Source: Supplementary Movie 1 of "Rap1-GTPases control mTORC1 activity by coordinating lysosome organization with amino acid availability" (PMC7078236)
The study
The authors work with cultured human cells and ask how the small GTPases Rap1A and Rap1B relate to amino acid supply, to lysosomes and to signalling by the growth kinase mTORC1. They compare fed and amino acid-starved cells, with normal or altered Rap1.

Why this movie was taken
It is the control siRNA condition of a live starvation series; a companion movie shows cells given siRNA against Rap1A and Rap1B. The cells are U2OS (human) stably expressing LAMP1-mCherry, which marks lysosomes and is shown here in greyscale (white on black). They were transfected with control siRNA, then placed in medium lacking all amino acids. Single panel, time-lapse fluorescence microscopy with a 60x oil objective, one frame per minute. The printed clock gives minutes of starvation, from 10 to 217 min; there is no frame from before starvation. Playback is 8 frames per second. The white bar at lower right in the first frame is 10 µm.

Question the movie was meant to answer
What happens, if anything, to the position, size, number and movement of the labelled lysosomes during amino acid starvation in control cells?

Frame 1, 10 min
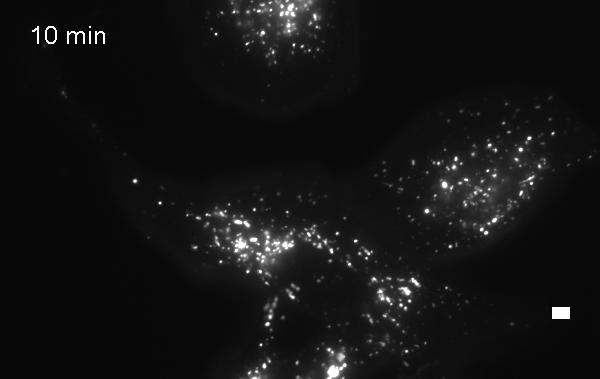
These U2OS cells are ten minutes into total amino acid withdrawal, and their lysosomes are still mostly small, separate organelles. LAMP1-mCherry sits in the membrane that bounds lysosomes and late endosomes, so each punctum is one such organelle or a few too close to resolve. From other work, lysosomes degrade cargo into reusable amino acids and also serve as the platform where Rag GTPases recruit mTORC1 when amino acids are plentiful. Starvation lowers mTORC1 activity and promotes autophagy, which supplies lysosomes with material to digest. Kinesins carry lysosomes outward along microtubules and dynein carries them inward; in several cell types starvation shifts this balance toward the nucleus. Control siRNA should leave Rap1A and Rap1B in place, so this series gives the normal response against which their loss can be judged.

The cells differ from one another already. The central cell concentrates lysosomes beside a dark, lysosome-poor area, probably its nucleus, while a few lie out along its long, thin process. The cell at its upper right has them scattered widely through the cytoplasm, and the uppermost cell, cut by the field edge, has a denser group with a sparse periphery. With no fed frame, I cannot tell whether these clusters predate starvation, and one still frame says nothing about movement.

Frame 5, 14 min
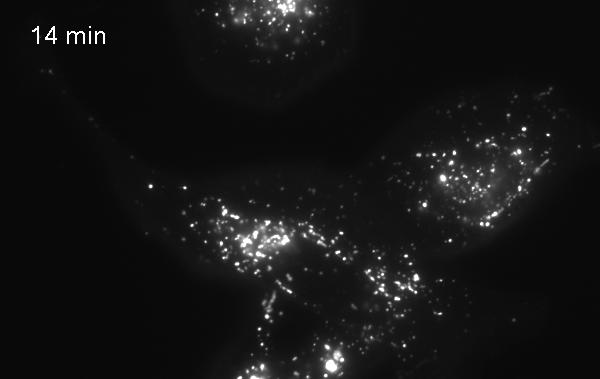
The lysosomes are motile but have not yet relocated as a population. In the central cell, a bright one at the base of the long process travels steadily toward the main cluster, covering about 9 µm by the printed bar in four minutes. Dynein pulling it along microtubules would give this direction, although retraction of the process could also carry it. The cluster beside the presumed nucleus looks slightly tighter, but the change is too small to call starvation-induced gathering.

The upper-right cell keeps its lysosomes dispersed, and its largest ones barely move while many small ones rearrange between minutes. Near its outer edge, a LAMP1-positive structure draws out into a thin tubule attached to a dimmer body. Motors probably pull the membrane along a microtubule. Lysosome reformation after autophagy also makes tubules, but in other work usually after hours of starvation, so this one need not be a starvation response. I see no clear overall change in lysosome size or number.

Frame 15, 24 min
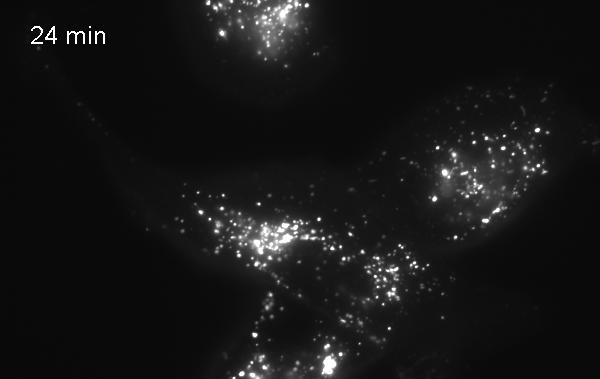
The central cell is beginning to draw lysosomes in from its periphery, though the shift is still modest. The two bright ones at the base of the long process leave over the first several minutes, that region stays nearly empty, and by 24 minutes the main cluster beside the presumed nucleus is more compact. Net dynein transport would explain this. The process itself keeps its outline, which weakens the retraction explanation in my last note. Starvation is a plausible cause, but this movie alone cannot separate it from ordinary traffic.

Outward or lateral routes remain in use: elongated LAMP1 structures repeatedly occupy one straight line running from the cluster beneath the dark area, probably a microtubule track.

The upper-right cell still keeps its lysosomes scattered. The tubule at its outer edge becomes a short rod, seemingly drifts outward and is gone by 24 minutes, so it was transient. The cells are not responding in step, and I see no consistent lysosome enlargement.

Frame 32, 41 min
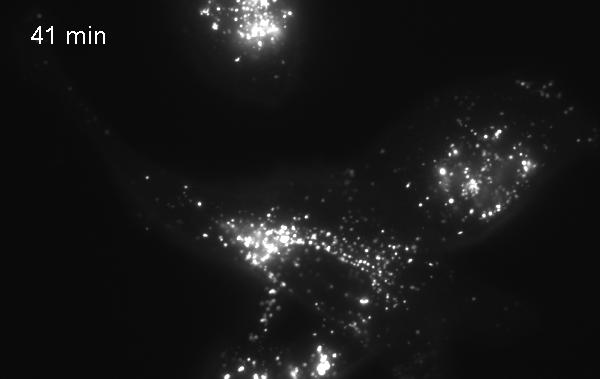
The central cell is now rearranging its lysosomes around the presumed nucleus, not simply pulling them all into one point. At 24 minutes it has a main cluster and a separate, looser group across the dark area. From about 32 minutes the second group loosens, and by 41 minutes a dense chain along the nuclear edge joins the two. Its bend suggests a shared microtubule bundle. One-minute sampling cannot tell whether the chain is filled by dynein-driven traffic from the second group, outward traffic from the cluster, or both. On the process side the cluster's fringe thins, consistent with continued net inward transport.

The upper-right cell begins to gather from its centre: a loose knot of lysosomes there tightens from about 34 minutes and forms a small bright core by 41, while its largest lysosomes stay around it and small ones persist at its far edge. The uppermost cell's group also looks tighter.

A large LAMP1 body appears below the chain by 38 minutes and remains at 41. Fusion, tethering or a rise into focus could explain it; general enlargement is still not evident.

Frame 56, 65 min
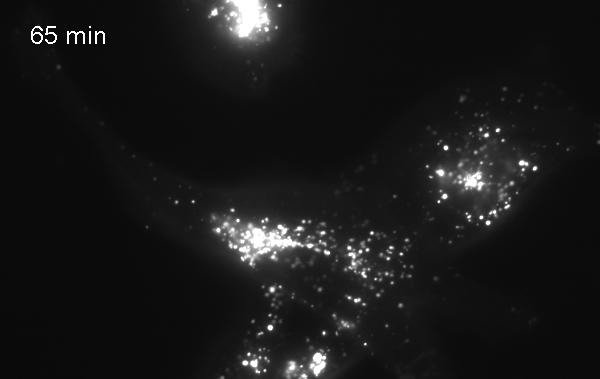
Gathering strengthens in two cells well before the hour. In the uppermost cell, lysosomes pack between about 46 and 55 minutes into a mass too bright to resolve, leaving few outside it. Dynein-driven clustering would explain this, although the cell's visible margin has also been drawing in, so rounding could stack lysosomes and add to the brightness.

The upper-right cell's central core more than doubles its bright area around 49-52 minutes and is a compact aggregate by 65. Its largest lysosomes still ring it and its far edge loses only a few small ones, so it gathers only part of its population. Tethering or fusion could build the aggregate; the light cannot separate them.

In the central cell, traffic still runs both ways. A bright lysosome travels roughly 28 µm outward along the long process from 41 to about 49 minutes, then reverses and returns faster toward the main cluster by about 57, as kinesin and dynein acting in turn would produce. The chain proves a transient link: it breaks up after about 53 minutes, leaving a dense cluster with a short linear spur and a looser second group. The large body below it was gone by 45 minutes, arguing against stable enlargement.

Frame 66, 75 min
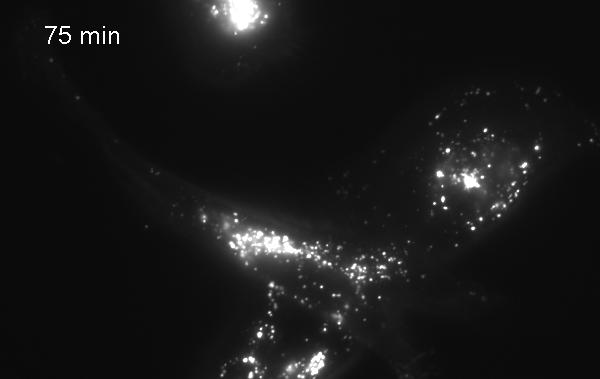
The central cell is compressing its lysosomes into a narrower, oblique band, and its shape is probably contributing. From about 70 minutes, the faint upper margin of its body slopes down toward the band, the loose lysosomes above the spur become fewer, and the second group flattens. A narrowing cell would squeeze organelles this way without extra dynein transport, so this is weaker evidence for active gathering than the earlier loss from the process. The main cluster's process-side end also draws inward. Small lysosomes again bridge the two groups, so the link I called transient can re-form.

The upper-right cell keeps its compact central aggregate, while other lysosomes line up in an arc along one side and a fainter arc persists farther out. Its peripheral pool is therefore still not emptied. The uppermost cell stays packed, but its mass is partly leaving the field.

Many lysosomes look smaller and sharper after 73 minutes, abruptly and field-wide, which suggests refocusing rather than shrinkage.

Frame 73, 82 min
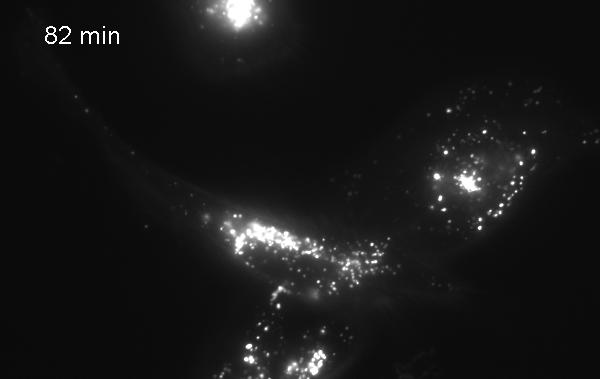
The central cell is probably withdrawing the margin that faces the lower cells, carrying lysosomes with it. At 75 minutes loose lysosomes trail from the second group along a faint extension. From about 78 minutes the extension fades, and by 82 minutes the trail has shortened to a curved rim and a lysosome-poor gap separates it from the cells below. A blurred LAMP1 body at that margin moves inward as well. Actomyosin retraction would explain such coordinated movement; dynein may add to it, and cells pulling apart is another possibility. The second group's outer end also draws in, leaving a nearly continuous band.

Better evidence for transport comes from the long process: two small lysosomes appear to creep toward the cell body at different rates, the farther one closing on the nearer. Simple retraction would not readily do that. It also shows the process is still not empty.

The upper-right cell keeps its aggregate, side arc and sparse periphery, so its gathering has stalled for now.

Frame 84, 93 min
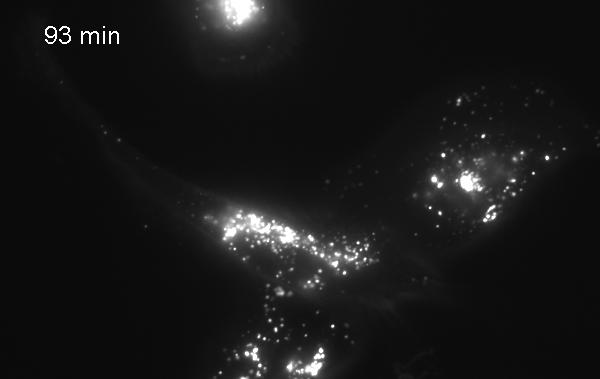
The central cell holds its lysosomes in the oblique band, and the second group is now almost continuous with the main cluster. The clearest transport is still in the long process, and it runs in both directions. The two small lysosomes there keep advancing toward the cell body, the leading one by about 25 µm; the trailing one stalls from about 86 to 91 minutes and then catches up. A faint third lysosome, first resolved close to this pair, instead travels outward by about 15 µm between 88 and 93 minutes. Opposite movements within a process that keeps its outline argue against simple retraction and favour dynein and kinesin working along the same process.

The margin facing the lower cells does not clearly withdraw further. The blurred body there resolves into several puncta by 93 minutes, so it was probably an out-of-focus group rather than one large lysosome.

The upper-right cell keeps its aggregate but reshuffles the rest. Around 84-86 minutes lysosomes briefly line up between the aggregate and the side arc, suggesting a microtubule route. The arc then breaks up; its lower members draw into a small, ring-like cluster, while others lie farther out. Tethering or fusion could form the new cluster. This cell is forming local groups rather than completing perinuclear gathering.

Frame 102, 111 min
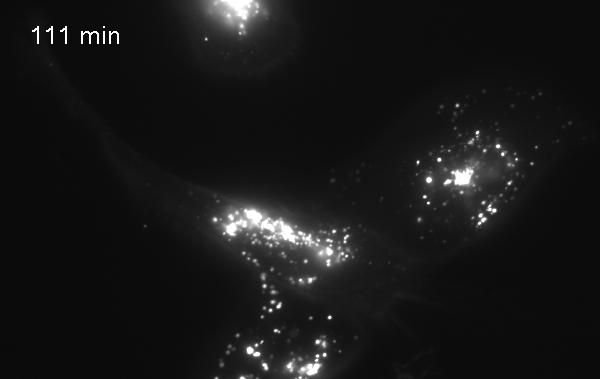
The central cell has continued to gather its lysosomes, both from the long process and within the band. The two small lysosomes in the process travel on toward the cell body between 93 and about 105 minutes, and by 111 minutes the process is nearly empty while keeping its outline, as net dynein transport would predict. The second group's outer end also draws steadily inward, and a bright, hazy focus builds at its inner corner from about 105 minutes. Gradual narrowing of the cell may still contribute, and stacking or crowding could explain the haze.

In the upper-right cell, one of two neighbouring large lysosomes leaves its partner by 99 minutes, stretches toward the central aggregate and reaches its edge by 111 minutes. Its partner barely moves, so whole-cell contraction does not explain this; directed transport probably does. The ring-like cluster loosens into separate puncta, which favours tethering over fusion. Some small lysosomes remain at the far edge, so gathering has resumed but is incomplete.

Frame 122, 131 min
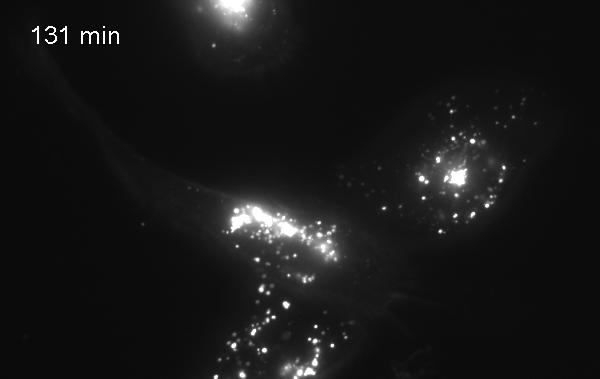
The central cell keeps compacting its lysosomes, and it has now drawn one in from near the far end of its long process. That small lysosome crosses the process between 112 and about 129 minutes, roughly 100 µm by the printed bar at about 6 µm per minute, while the outline stays in place; sustained dynein transport explains this better than retraction. In the band, separate puncta nearest the process crowd into a few bright clumps, most clearly after about 121 minutes, while loose lysosomes beneath thin out. Gathering with tethering would explain this; the light cannot tell packing from fusion. The second group's outer end also moves inward, but its members stay distinct, and the bright focus at its inner corner fades, so that was probably transient stacking. The curved rim of lysosomes below the band persists.

The upper-right cell holds its central aggregate while the former ring-like cluster spreads into a spaced arc by 121 minutes. Between 124 and 131 minutes a bright lysosome, apparently the same one, leaves the lower arc and moves outward, so kinesin transport probably still operates two hours into starvation. Small lysosomes at the far edge lie closer in by 131 minutes, but the cell's faint margin seems to have withdrawn too, which could have carried them.

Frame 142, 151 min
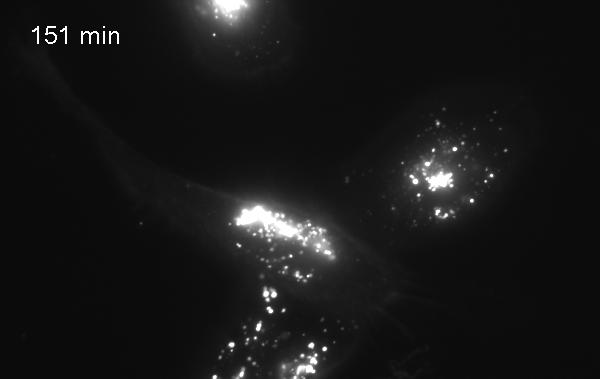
The upper-right cell has resumed gathering, but its body also seems to be contracting or shifting. The central aggregate broadens by 151 minutes and, with the surrounding lysosomes, moves toward the central cell, while those at the far edge travel farther inward. Actomyosin contraction could produce this collective displacement, so dynein need not account for all of it. Individual transport continues: the lysosome that had moved outward turns back by about 134 minutes, and around 144 minutes a thin LAMP1-positive line points from that region toward the aggregate, suggesting a microtubule route. The lower arc collapses again into a small, ring-like cluster, supporting reversible tethering.

In the central cell, the process-side clumps become an almost continuous mass, while the second group and curved rim keep separate lysosomes. Packing explains this without requiring fusion.

Below, several large lysosomes line up in a column around 141–144 minutes and then bunch near its top, close to the central cell. Not every population is therefore converging on a perinuclear site.

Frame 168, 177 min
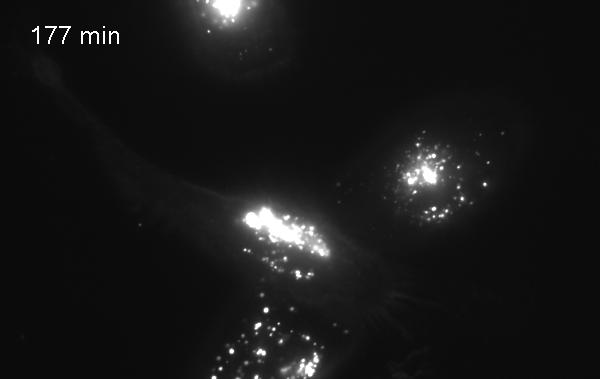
The central cell packs its band more tightly, and gathering now reaches the lower cell too. Between 151 and 177 minutes the band shortens from both ends, and the second group, previously separate puncta, fills into a denser mass against the first. Dynein-driven crowding would explain this, with cell narrowing probably helping. The long process seems to withdraw at its far tip, which becomes a faint bulb, but it holds almost no lysosomes, so this cannot be feeding the band. The curved rim still persists.

In the lower cell, the large lysosomes bunched near the central cell separate by about 160 minutes and then move back toward the main population. They part and rearrange as they go, favouring transport over retraction alone. Their outward position was therefore temporary.

The upper-right cell shifts its aggregate further toward the central cell and surrounds it with a halo of small lysosomes, while its far edge empties almost completely by 170 minutes. Against that trend, one bright lysosome leaves the side arc and moves about 8 µm outward at 161-164 minutes, then stays out, so outward transport still operates. The ring-like cluster loosens, most clearly around 171-175 minutes, and gathers again by 177, another sign of reversible tethering.

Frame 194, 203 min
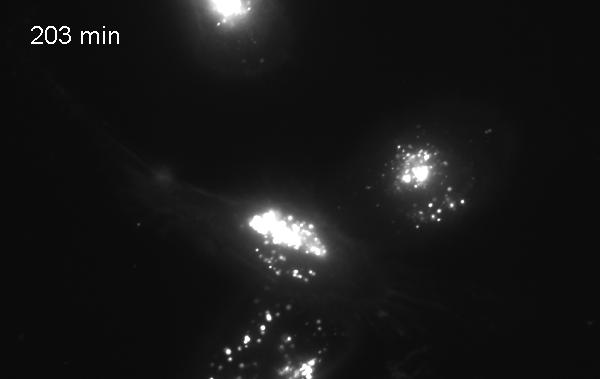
The central cell is now retracting its long process, after that process has already lost nearly all its lysosomes. The faint bulb at its tip slides toward the cell body, fastest between about 181 and 190 minutes at roughly 6 µm per minute, leaving a thin strand behind. Actomyosin contraction after loss of adhesion would explain this, with the strand probably a retraction fibre. The lysosome band goes on shortening, by about a tenth over the interval, and the curved rim persists; the withdrawing process brings almost no lysosomes with it.

The upper-right cell pulls its halo somewhat closer to the aggregate, while its lower cluster spreads into an arc by about 185 minutes. The bright lysosome that had sat outside this arc stays there until 194 minutes, and a minute later one of similar brightness has joined the arc's end, about 11 µm away. It is probably the same organelle, moved by directed transport along the cell's edge rather than into the aggregate. The arc remains separate.

The lower cell keeps rearranging: its larger lysosomes form an arch near 194 minutes, then an oblique row by 203. They remain motile, without further net gathering on that side.

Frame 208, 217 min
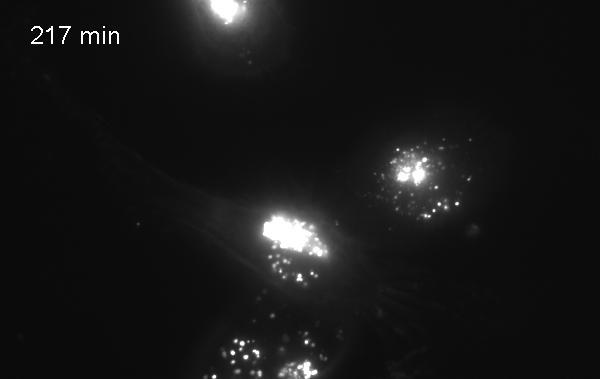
The central cell is contracting around its lysosomes. The bulb keeps sliding inward and blurs into the cell body by about 215 minutes. The band's process-side end then shifts the same way, fastest after 212 minutes, as does the nearby rim, while the opposite end barely moves; the band becomes shorter and slightly broader, a rounder mass. This shared shift favours actomyosin contraction, although dynein may help pack the band.

The upper-right cell's aggregate looks more clearly two-lobed because the smaller, already visible lobe brightens, which suggests added packing there rather than break-up. The arc still stands apart, and one or two small lysosomes reappear between the aggregate and the far edge from about 210 minutes, probably through continued outward traffic. In the lower cell, the oblique row curls into a ring by about 212 minutes and a rounded cluster by 217, away from the central cell but separate from its other group.

After 217 minutes, these control cells show net but uneven gathering of still-motile lysosomes, without clear general enlargement; crowding prevents a reliable count. Without fed cells, starvation remains the probable rather than proven cause.

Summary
Lysosomes degrade cargo into reusable amino acids and serve as a platform for mTORC1. Kinesins carry them outward along microtubules and dynein carries them inward; in several other cell types, starvation favours the inward direction (PMC5691037). Here LAMP1-mCherry marks lysosomes and late endosomes in control U2OS cells.

At 10 minutes most are separate, and the upper-right cell has them widely scattered. By 41 minutes the central cell has gathered lysosomes around its presumed nucleus, linking two groups by a chain. The uppermost cell packs its lysosomes between about 46 and 55 minutes, while the upper-right cell forms a central core by 41 that is a compact aggregate by 65. The central cell's long process loses nearly all its lysosomes by 111 minutes while keeping its outline, and one last small lysosome crosses it at 112-129 minutes, which favours dynein transport. Its band then crowds into a dense mass by 217 minutes, probably helped by cell contraction. The upper-right cell gathers in episodes, with reversals, and the lower cell mainly rearranges its groups.

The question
The movie answers partly. Position is clearest: lysosomes in the three upper cells gather into compact, probably perinuclear groups, at different rates and incompletely. Movement continues throughout, in both directions: lysosomes travel outward in the long process at 41-49 and 88-93 minutes, and in the upper-right cell at 124-131 and 161-164. It slows in the central cell, where the share of resolvable lysosomes outside the dense mass that stay within about 1 µm from one minute to the next rises from about a quarter in the first 20 minutes to about 0.8 around 150-170; the upper-right and lower cells show little such slowing. Size shows no consistent enlargement; bright masses could be packing, tethering or fusion. Number cannot be judged, because crowded lysosomes merge optically and others leave focus or the field. Cell contraction accounts for some displacement. Without a pre-starvation frame, starvation is the probable cause here. The companion movies fit this but show few cells: a second starved control also tightens its groups, a control cell without stated starvation has scattered lysosomes, one starved for 6.5 hours has them compact, and cells given Rap1 siRNA still have scattered groups at 239 minutes.

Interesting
First, the upper-right cell repeatedly opens and closes its small ring-like lysosome cluster (ring at 93, arc at 121, ring at 151, arc by about 185 minutes). I am fairly confident it is reversible; this suggests tethering rather than fusion. Faster three-dimensional imaging with a lysosomal content-mixing assay would test it.

Second, the central cell retracts its long process, fastest at 181-190 minutes, about 50 minutes after the last lysosome seen crossing it. Lost lysosomal support for adhesion is speculative; starvation-induced contraction or light damage could do the same. Imaging fed cells at the same light dose, labelling adhesions and tethering lysosomes in the process would separate these.

Third, the central cell keeps a rim of separate lysosomes beside its dense mass to 217 minutes. I am confident the rim persists, but not that its lysosomes are a distinct class; they may simply border the nucleus. Nuclear and microtubule dyes, pH and protease probes, and Arl8b or Rab7 labelling would test this.

